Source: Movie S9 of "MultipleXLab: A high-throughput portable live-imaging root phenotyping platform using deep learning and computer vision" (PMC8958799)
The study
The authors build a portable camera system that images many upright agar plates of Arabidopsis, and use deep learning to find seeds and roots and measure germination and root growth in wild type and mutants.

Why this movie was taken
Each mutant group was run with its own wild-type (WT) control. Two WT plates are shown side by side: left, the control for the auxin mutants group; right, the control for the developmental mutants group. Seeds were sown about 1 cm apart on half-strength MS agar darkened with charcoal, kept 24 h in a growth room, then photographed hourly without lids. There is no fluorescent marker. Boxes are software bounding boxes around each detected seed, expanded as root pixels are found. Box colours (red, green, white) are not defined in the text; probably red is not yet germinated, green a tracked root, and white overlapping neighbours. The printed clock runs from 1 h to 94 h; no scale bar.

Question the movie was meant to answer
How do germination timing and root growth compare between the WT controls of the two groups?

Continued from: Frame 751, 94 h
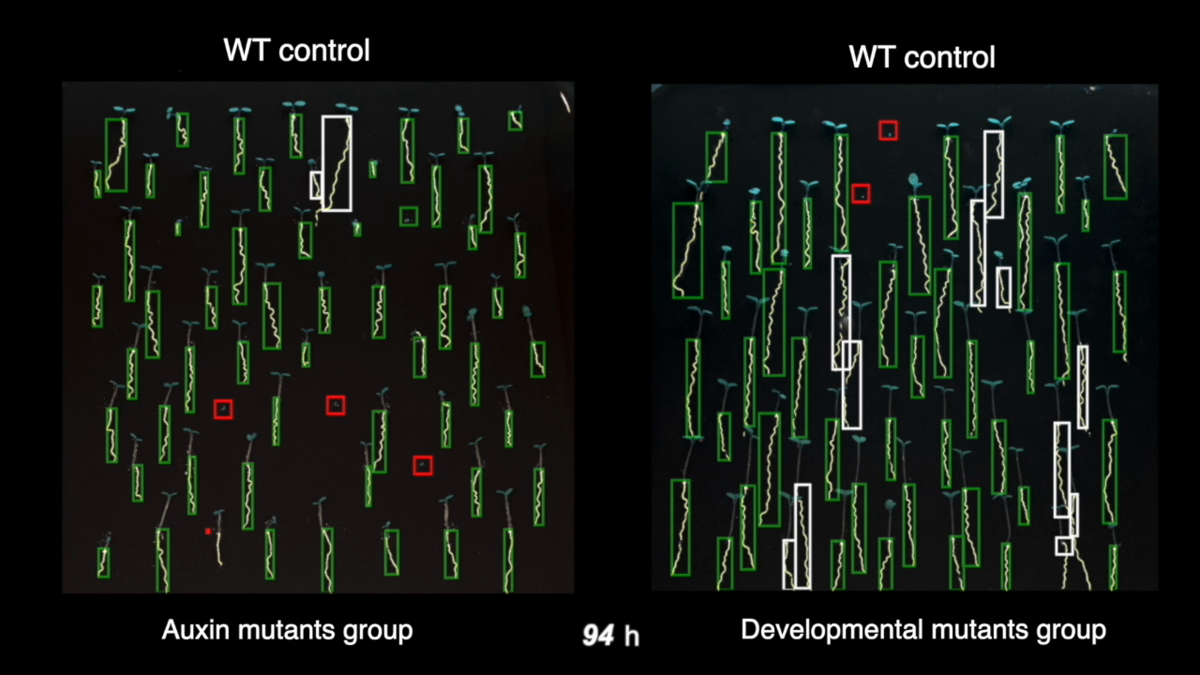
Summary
Wild-type Arabidopsis embryos here leave the seed coat, then elongate as gravity-guided seedlings. From other work, gibberellin/abscisic acid balance and endosperm weakening control emergence. Embryonic cell expansion then pushes the radicle out, and the meristem and elongation zone, with auxin steering the tip, sustain root growth.

Nearly all seeds are compact at 1 h; one developmental-group radicle is probably already emerging. That group emerges mostly after 7 h, with 33 of 56 called at 13 h, 49 at 25 h and 54 by about 33 h. The auxin group starts after about 19 h, reaching 32 of 62 at 25 h, about 54 at 49 h and 58-59 by 94 h. Short roots become long, mostly downward and often waving. Cotyledons open and hypocotyls lengthen, more so in lower rows.

Root growth rises and falls about once a day. Mean rate in the developmental group is about 0.18 mm per hour before 32 h, 0.08 near 37 h, 0.29 near 53 h, 0.16 near 62 h, 0.26 near 73 h and 0.14 near 88 h. The auxin group swings nearly in step but lower, from 0.07 near 60 h to 0.17 near 72 h and 0.2 at the end. Late on, crossing neighbours and the imaged edge hide some growth.

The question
The movie answers partly. Germination is clear: the auxin-group control reaches half-germination about 12 h later and spreads out more, but final capacity matches (94-95% against 96%). The 13, 25 and 49 h frames show this.

Root growth also differs. Auxin-group roots at 73 h (median about 5.3 mm below the seed) resemble developmental-group roots at 49 h (5.1 mm), so size lags by about a day, twice the germination lag. Later germination is not the whole reason. Starting each measurable root at 2.2 mm, 36 h later the median is about 6.7 mm in the auxin group and 9.7 mm in the developmental group. One plate per group, obstructed tips and approximate scaling limit the comparison, and the movie cannot say whether seed batch, temperature or light slowed this plate. Each mutant group still needs its own control.

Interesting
First, roots of different ages and rows, on both plates, slow and speed together about once a day, and hypocotyls broadly follow. I am confident of the rhythm, but light and temperature were not recorded, so a day-night cue and the circadian clock cannot be separated. Daily root growth oscillation is known in long days and is blurred in continuous light (PMC8290196). Repeating the run under constant light and temperature, with a clock mutant such as *elf3*, would test this. Any rate quoted for a mutant should span whole days.

Second, hypocotyls are longer in lower rows on both plates, especially at 73 and 94 h. This could mean weaker light and more PIF-driven expansion lower down. I am confident of the pattern, but unsure of the cause. Measuring light by row, rotating sowing positions and testing *pif* mutants would separate light from position.

Third, a few seeds stay silent through 94 h, including two on the developmental plate. They could be dormant or dead, and the movie cannot tell. Gibberellin or cold treatment, then tetrazolium staining of seeds that remain silent, would distinguish these.

